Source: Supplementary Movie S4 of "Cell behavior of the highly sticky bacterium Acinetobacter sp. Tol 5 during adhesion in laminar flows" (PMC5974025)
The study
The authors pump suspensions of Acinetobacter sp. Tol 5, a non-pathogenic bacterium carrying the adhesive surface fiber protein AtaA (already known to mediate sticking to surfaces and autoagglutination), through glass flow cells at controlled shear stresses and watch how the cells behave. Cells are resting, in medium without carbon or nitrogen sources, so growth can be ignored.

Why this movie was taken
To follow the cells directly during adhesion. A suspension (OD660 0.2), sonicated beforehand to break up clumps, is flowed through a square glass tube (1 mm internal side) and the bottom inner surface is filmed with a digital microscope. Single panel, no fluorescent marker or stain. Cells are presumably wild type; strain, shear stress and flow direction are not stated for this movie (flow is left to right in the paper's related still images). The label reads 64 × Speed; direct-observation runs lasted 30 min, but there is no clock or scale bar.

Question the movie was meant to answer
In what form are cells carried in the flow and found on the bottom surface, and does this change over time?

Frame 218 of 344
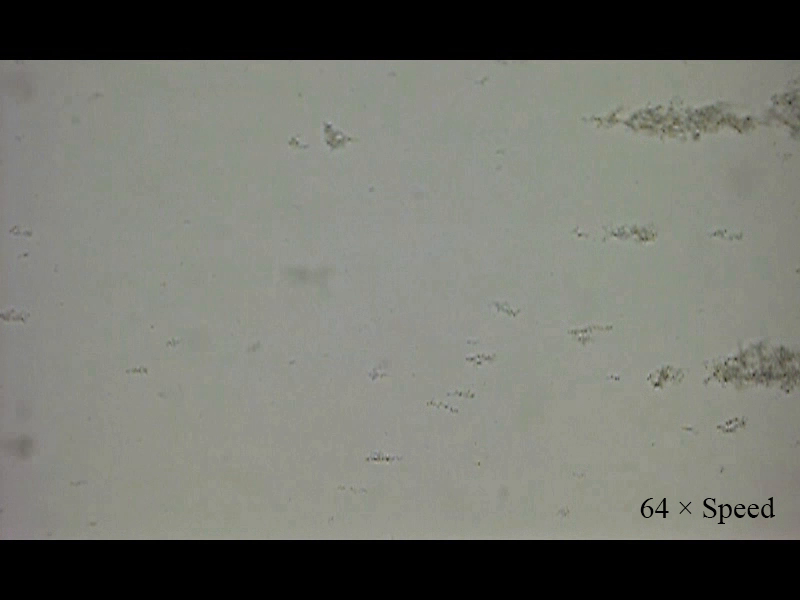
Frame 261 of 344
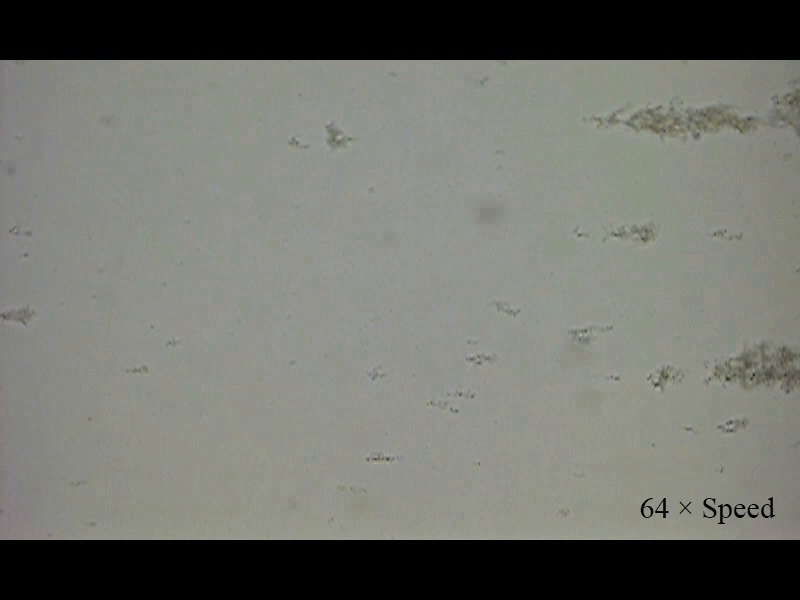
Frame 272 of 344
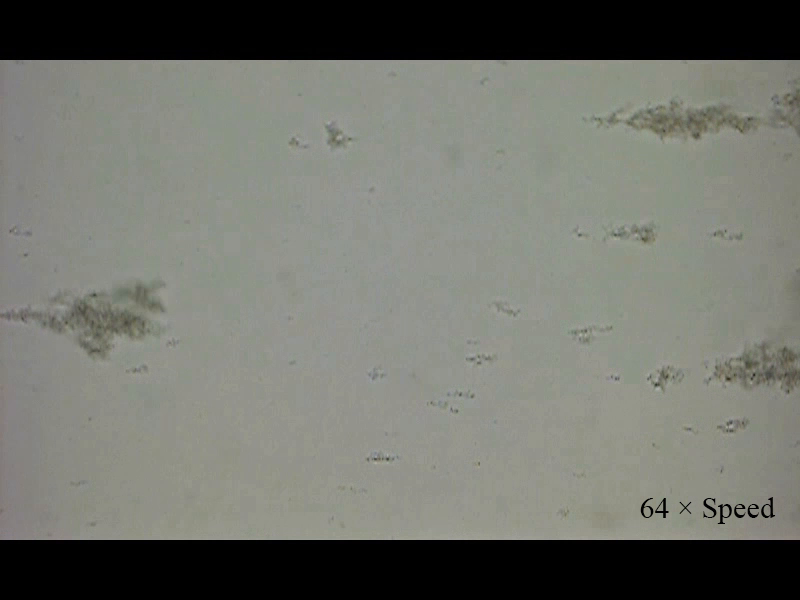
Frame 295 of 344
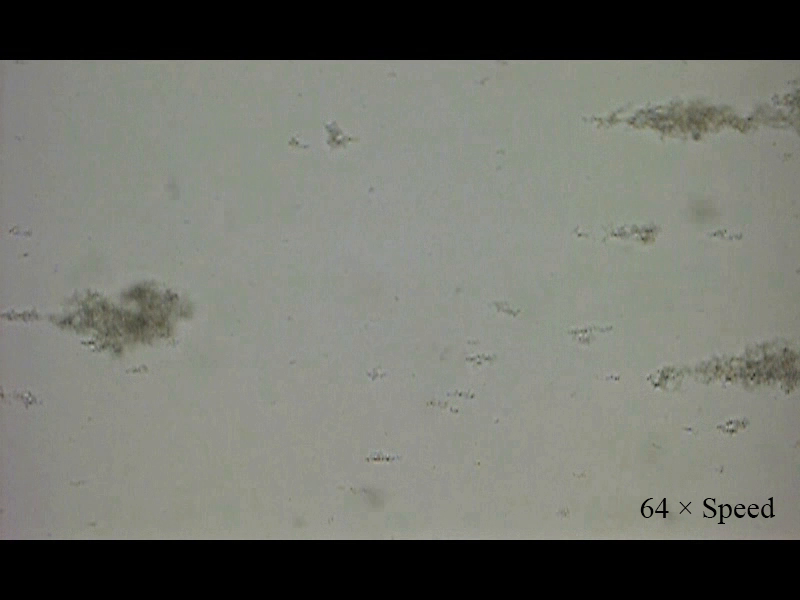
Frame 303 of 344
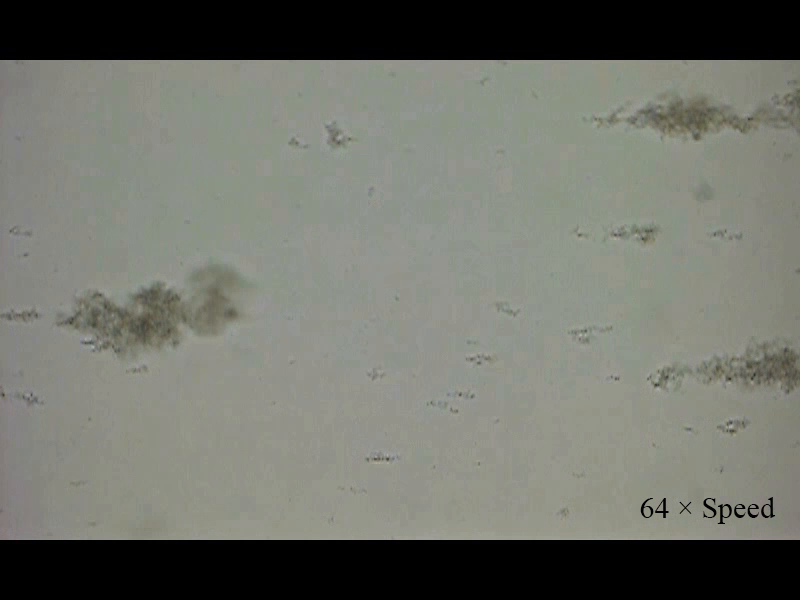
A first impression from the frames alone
The clump that founds the third mass is larger than nearly all clumps seen in transit, so it may be a dislodged wall deposit from upstream. Seen: between frames 261 and 265 a body several times longer than most passing blurred clumps in the sampled frames appears behind the small cluster. It is partly sharp within a few frames. The attached masses here are seen to break upstream links (notes 6, 7, 12). Inference: instead of being an ordinary suspended aggregate, this body could be a deposit that grew on the wall upstream, tore loose, slid along near the glass and was caught again. The large, fairly sharp body crossing low in the field at frame 128 may be another such traveller. This would be a second transport mode beside flow-borne clumps: grow, dislodge, recapture. Alternatives are a rare large clump from the reservoir, or several captures within a few frames.

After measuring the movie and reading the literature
A big drifting clump stuck in one step
One unusually large clump of sticky bacteria lodged behind a small attached cluster between two frames; because at least one clearly bigger clump drifts freely past in the same film, its size alone does not show it was torn off the wall upstream, and where it came from was never filmed.

Acinetobacter sp. Tol 5 cells clump in suspension, and the clumps settle and stick. The first reader noticed that the body founding the left-hand mass is larger than most clumps drifting by, and suggested it had grown on the wall upstream and torn loose. The test that would settle this, filming the upstream wall or inlet, cannot be run on these movies.

The arrival is real and abrupt. Frame 263 shows only the small cluster at the edge; frame 264 shows the whole body attached behind it, with no splice, drift or exposure jump. It covers about 4200 pixels and stays. Of 1340 detections of passing bodies (median 317 pixels), 2 are as large in outline and only 1 is also darker in total. So it is rare in size, and that rarity speaks for the reader's suspicion.

But it is not beyond what drifts freely. At frame 90 a loose clump of about 10,100 pixels, 2.3 times as dark in total, is in mid-field and gone by the next frame. Many more must pass unsampled at 64x (inference). The same mass changes by similar amounts at frames 272, 301 and 334, partly by rearrangement. The proposed second traveller, frame 128, is an ordinary large passer of about 1900 pixels. Drifting clumps at frames 83 and 128 are as sharp, relative to contrast, as the founding body, so sharpness does not reveal wall travel.

Two indirect tests do not favour a dislodged deposit. Large passers do not become more frequent as deposits build, and none of 7 detected losses of attached material looks like a whole deposit leaving. The same scan detects the known gains. Both tests are weak, since the relevant wall is out of view. Masses do part from upstream links, the left one at about frames 294-298, but it stays in the field. Movie S1, slowed four times, shows the ordinary route: blurred clumps drift along an attached mass and some lodge at its rear. Movies S2 and S3 cannot test origin.

The paper already gives the ordinary account: clumps grow while flowing, stack behind attached ones, and break up at 9.46 mN m-2. Figs 2, 3 and 5 add endpoints only. Recapture is not described. In Staphylococcus aureus, clumps seen for one or two frames were likewise inferred to have broken loose upstream.

I put suspended clumps at about 80% and an upstream deposit at about 15%. What is seen is one abrupt capture; its origin is untested.

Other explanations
(1) Deposit dislodged upstream and recaptured: about 15%. For: the body is rare in size; attached masses part from upstream links (left mass, about frames 294-298); the paper reports breakage at 9.46 mN m-2, and the shear stress of S4 is not stated. Against: a scan of frames 51-339 found 7 loss events of 200-1488 px, all on or beside growing masses and most coinciding with gains there; 0 of 7 looks like a whole deposit leaving. Passers of at least 2500 px do not rise as deposits build: 3, 6, 1, 9, 2, 1 in successive bins of ~49 frames. Small counts, and neither test sees the upstream wall, so both are weak. (2) Several captures within one frame gap: not separable at this sampling; perhaps a quarter of the 80% (judgement); the lobed outline at 264-265 allows it. (3) Splice, drift or exposure artefact: under 1%, excluded by a check. Remainder: other or unknown.

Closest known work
Nearest for the mechanism: PMC6637047 (passages opened), S. aureus in microchannels; large agglomerations seen in one or two frames, inferred by its authors to have broken loose upstream out of view and been carried downstream; it cites rolling migration. Same kind of evidence and inference; differs in being a growing biofilm of another species, and in the passages read recapture is not followed. Nearest for the ordinary account: PMC5974025 (opened), same movie, stacking and breakage but not recapture. PMC4807362 (passages opened): P. aeruginosa aggregates, including sloughed ones, seed biofilms; differs in its focus on growth. PMC4538384 (listing only): moving flocs stick to micropillars and are sheared into streamers. Left as new: only the untested possibility of recapture without growth in Tol 5.

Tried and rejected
Sharpness as a mark of near-wall travel: rejected, free passers f83 and f128 score like attached bodies. The f128 body as a second traveller: rejected, ordinary upper tail. More large passers later: not found. A deposit leaving within the field: none found. Splice, drift or exposure jump at 263-264: not found. 'Larger clumps are common in transit', a refutation the first reader named: NOT met; they are rare (2 of 1340). One combined script returned nothing and was rerun in reduced form. Transit time not measured: S1 repeats each image about four times and the frame rate was unavailable.

